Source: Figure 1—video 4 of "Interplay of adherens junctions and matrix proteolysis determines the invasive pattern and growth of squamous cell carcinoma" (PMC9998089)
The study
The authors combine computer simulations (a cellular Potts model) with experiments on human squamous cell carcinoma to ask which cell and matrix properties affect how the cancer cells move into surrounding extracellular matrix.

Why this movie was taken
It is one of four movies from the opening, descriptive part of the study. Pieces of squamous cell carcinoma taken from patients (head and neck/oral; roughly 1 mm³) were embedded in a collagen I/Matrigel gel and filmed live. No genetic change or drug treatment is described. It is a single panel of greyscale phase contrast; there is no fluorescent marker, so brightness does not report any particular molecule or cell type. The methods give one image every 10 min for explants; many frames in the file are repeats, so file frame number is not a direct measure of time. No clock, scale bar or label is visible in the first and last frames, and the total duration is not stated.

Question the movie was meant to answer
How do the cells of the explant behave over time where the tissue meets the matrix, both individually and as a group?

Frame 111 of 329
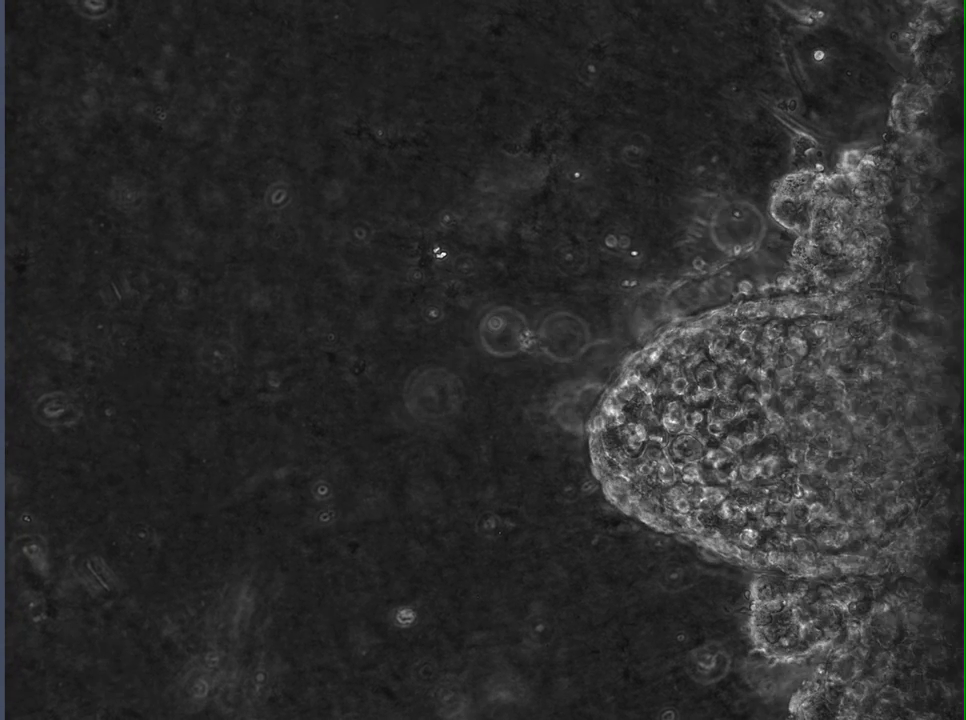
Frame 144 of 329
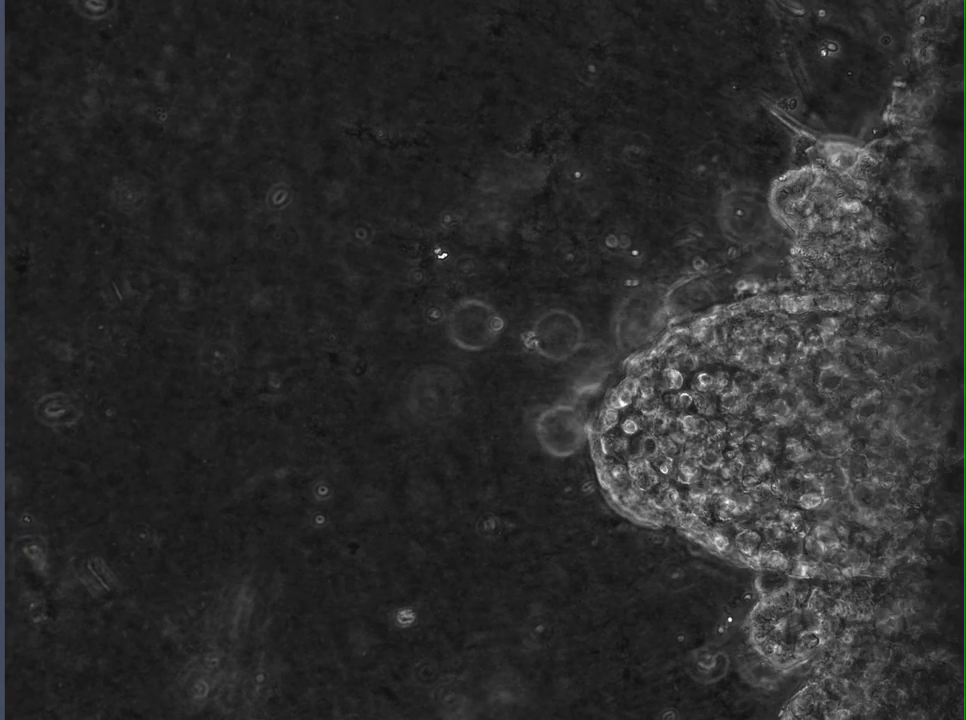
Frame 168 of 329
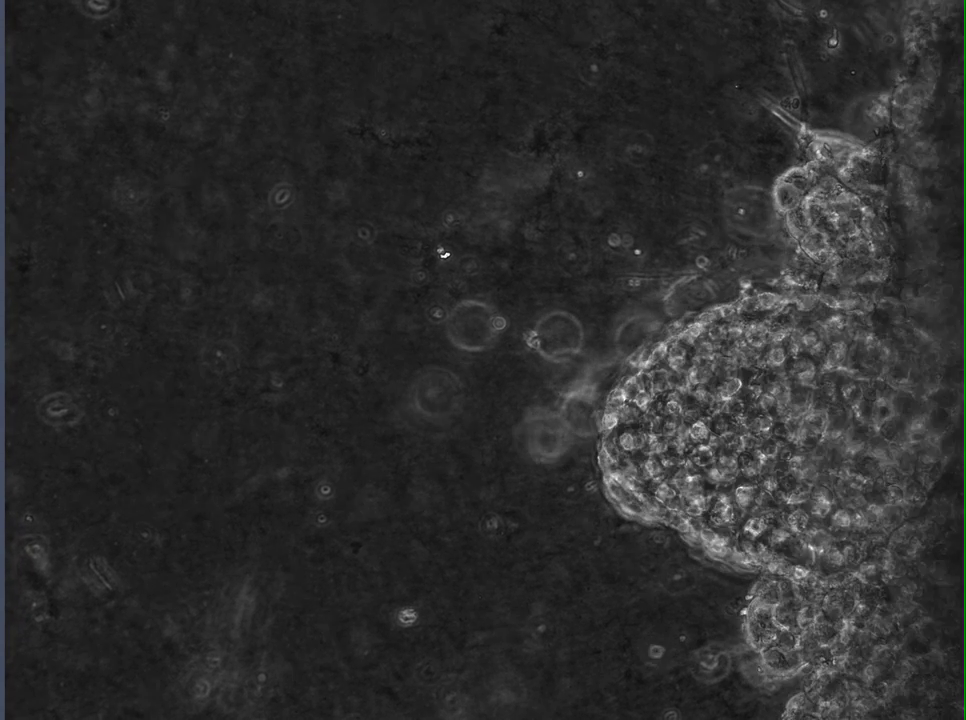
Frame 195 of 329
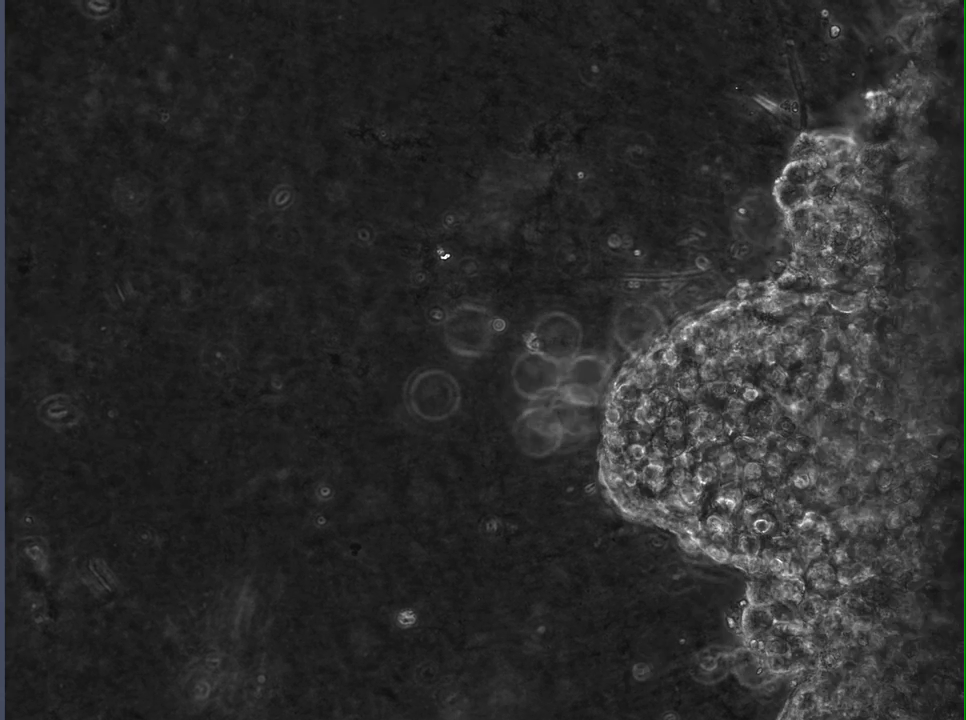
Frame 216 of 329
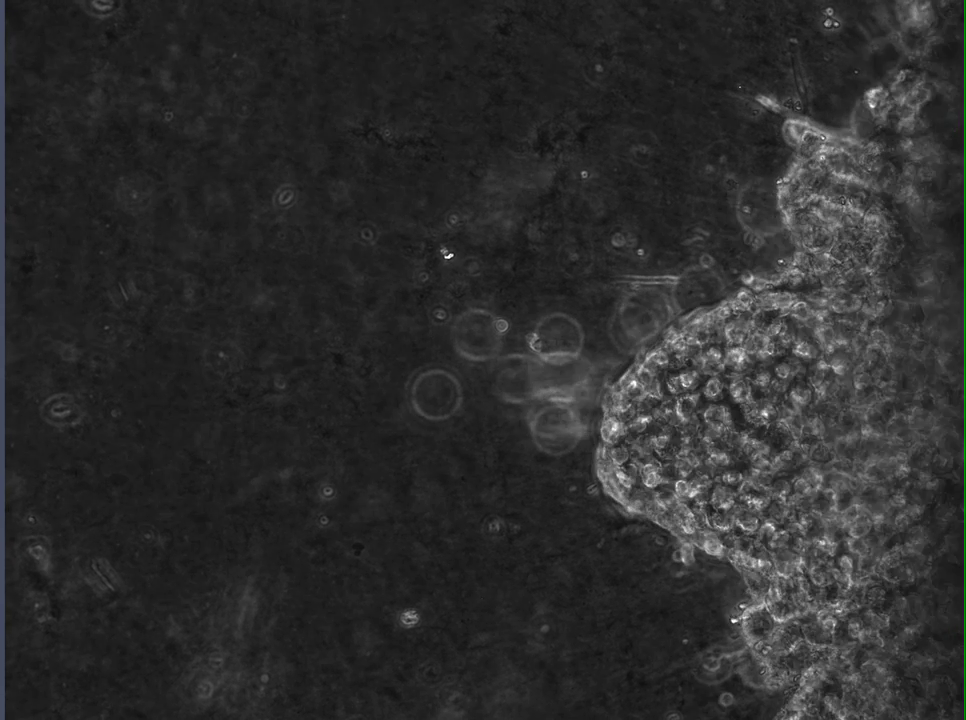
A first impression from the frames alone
Rings of one size may be cells moving on one shared plane, not three-dimensional invasion. SEEN: Most loose bodies are thin rings of nearly identical diameter. They overlap without deforming, move independently and even oppositely (309-327), and mostly keep that diameter while moving. KNOWN: the apparent size of a defocused object in phase contrast depends on its distance from focus. INFERENCE: a shared size means a shared depth. An interface such as the dish floor or gel surface would create this and would allow fast two-dimensional crawling with little matrix resistance. It could explain why single bodies travel several core-cell widths while the embedded front stalls. Cells of similar size at a similar depth within the gel remain possible.

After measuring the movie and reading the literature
Ring-shaped bodies are probably defocused cells in one layer
About eight sharp, identical rings beside this piece of tumour are most likely ordinary single cells lying out of focus at nearly one height, but no depth images exist, so neither that height nor any surface they might crawl on has been tested directly.

No z-stack exists for this movie, so the central claim, that the rings share a plane and crawl on a surface, cannot be tested directly. What can be tested is whether the rings have one size and whether they behave like large bodies or defocused small ones.

The movie shows a rounded dome of carcinoma tissue in a collagen/Matrigel gel, with pale rings gathering outside it. The size claim holds for the sharp rings left of the dome. Eleven tracks have radius 23.1 px with 1.5% spread; three pairs are probably the same body, leaving about eight bodies, and all seven rings tracked together at frame 327 lie between 22.8 and 23.5 px. The detector recovers artificial rings of 16-34 px equally well, and in-focus round cells in video 1 vary by about 16%. None of the three companion movies has such uniform rings. Outside the cluster, one of three tracks is 15% larger, and blurred bodies could not be measured. The shared size is local.

Defocus is the likely reason. Sharp debris is not carried along when a ring sweeps over it, and rings overlap to about half a diameter while staying round. A wave-optics model gives bright rings whose radius follows defocus more than cell size for a weakly refracting cell, but less cleanly for a more refracting one. I first read the closest approach, about 25 px, as cells excluding each other in one layer. A stricter check weakened this: the closest tracked pair is 23.7 px, and looser detection yields closer candidates, some of them false. It is only suggestive.

The biological reading is therefore partly supported. A nearly shared height for about eight cells is likely. Why they share it is untested: a gel surface, or a common level within the gel, would look alike. The model hints at cells above the dome on an inverted stand, rather than on the dish floor, but the stand is not stated. Fast crawling is not general: one body moved 73 px in about 80 min, and most lingered. Opposite motion at the end is real for one pair, though one partner moves little. Cell identity is unknown.

Figure 1c shows the rings, but the text does not mention them and its tracks appear to cover only tissue cells. Spreading along interfaces in collagen is known (PMC10753497), and defocus-dependent images are standard optics. What remains is a modest caution: these cells should not be assumed to invade in the dome's plane.

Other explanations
1. Cells at a common level inside the gel, no interface: fits all size data; separating test (z-stack with gel surfaces) cannot be run; about 0.4.
2. Selection of sharp rings: cells at other depths are blurred and escape measurement. For: blurred bodies exist. Against: simulated rings persist over 150-300 um for the weaker refractive index while radius doubles, and the detector accepts all sizes. About 0.15 as the main cause.
3. Truly large (46 px) spheres or ghost cells: against, uniformity, overlap to half a diameter, unmoved debris, change into streaks; about 0.05. Spheres at different depths could overlap, so overlap alone does not exclude this.
4. Bubbles or reflections: against, separate paths, reversals, shape change, emergence at the tissue edge; about 0.01.
5. Immune or stromal cells: no marker; identity cannot be told and does not alter the depth question.

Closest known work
Nearest for the biology: PMC10753497 (opened at passages). Melanoma spheroid cells spread as a sheet along a collagen-collagen interface, up to about 400 um, even when collagen degradation is inhibited. Same: cells leaving along a plane. Differs: designed cleft, z-imaging, cell line.
Nearest for the optics: PMC3928359 (opened at passages). Images of phase objects change with defocus. Differs: bright field, tiny objects.
PMC6342997 (opened at passages): cancer cells leave spheroids along fibroblast protrusions; no depth reading from rings.
PMC9998089 (opened): same movie, rings shown but not discussed.
Left as new: only the application, reading equal rings in this explant movie as a probable shared height. Eight title/abstract searches found no such use; other hits were not opened.

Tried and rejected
First ring detector run gave no output; rerun on a cropped field. Dome-tip tracing was noisy. Dome autocorrelation gave unstable peaks of 21-35 px and is unused. A tilt fit to all 14 tracks was driven by one upper-right body and failed when predicted from the left cluster. The strict claim of no approach below 25 px did not survive looser thresholds or track fits, and is narrowed. Counting 11 tracks as 11 bodies was rejected. Exact depth is not claimed, as simulations depend on assumed optics.

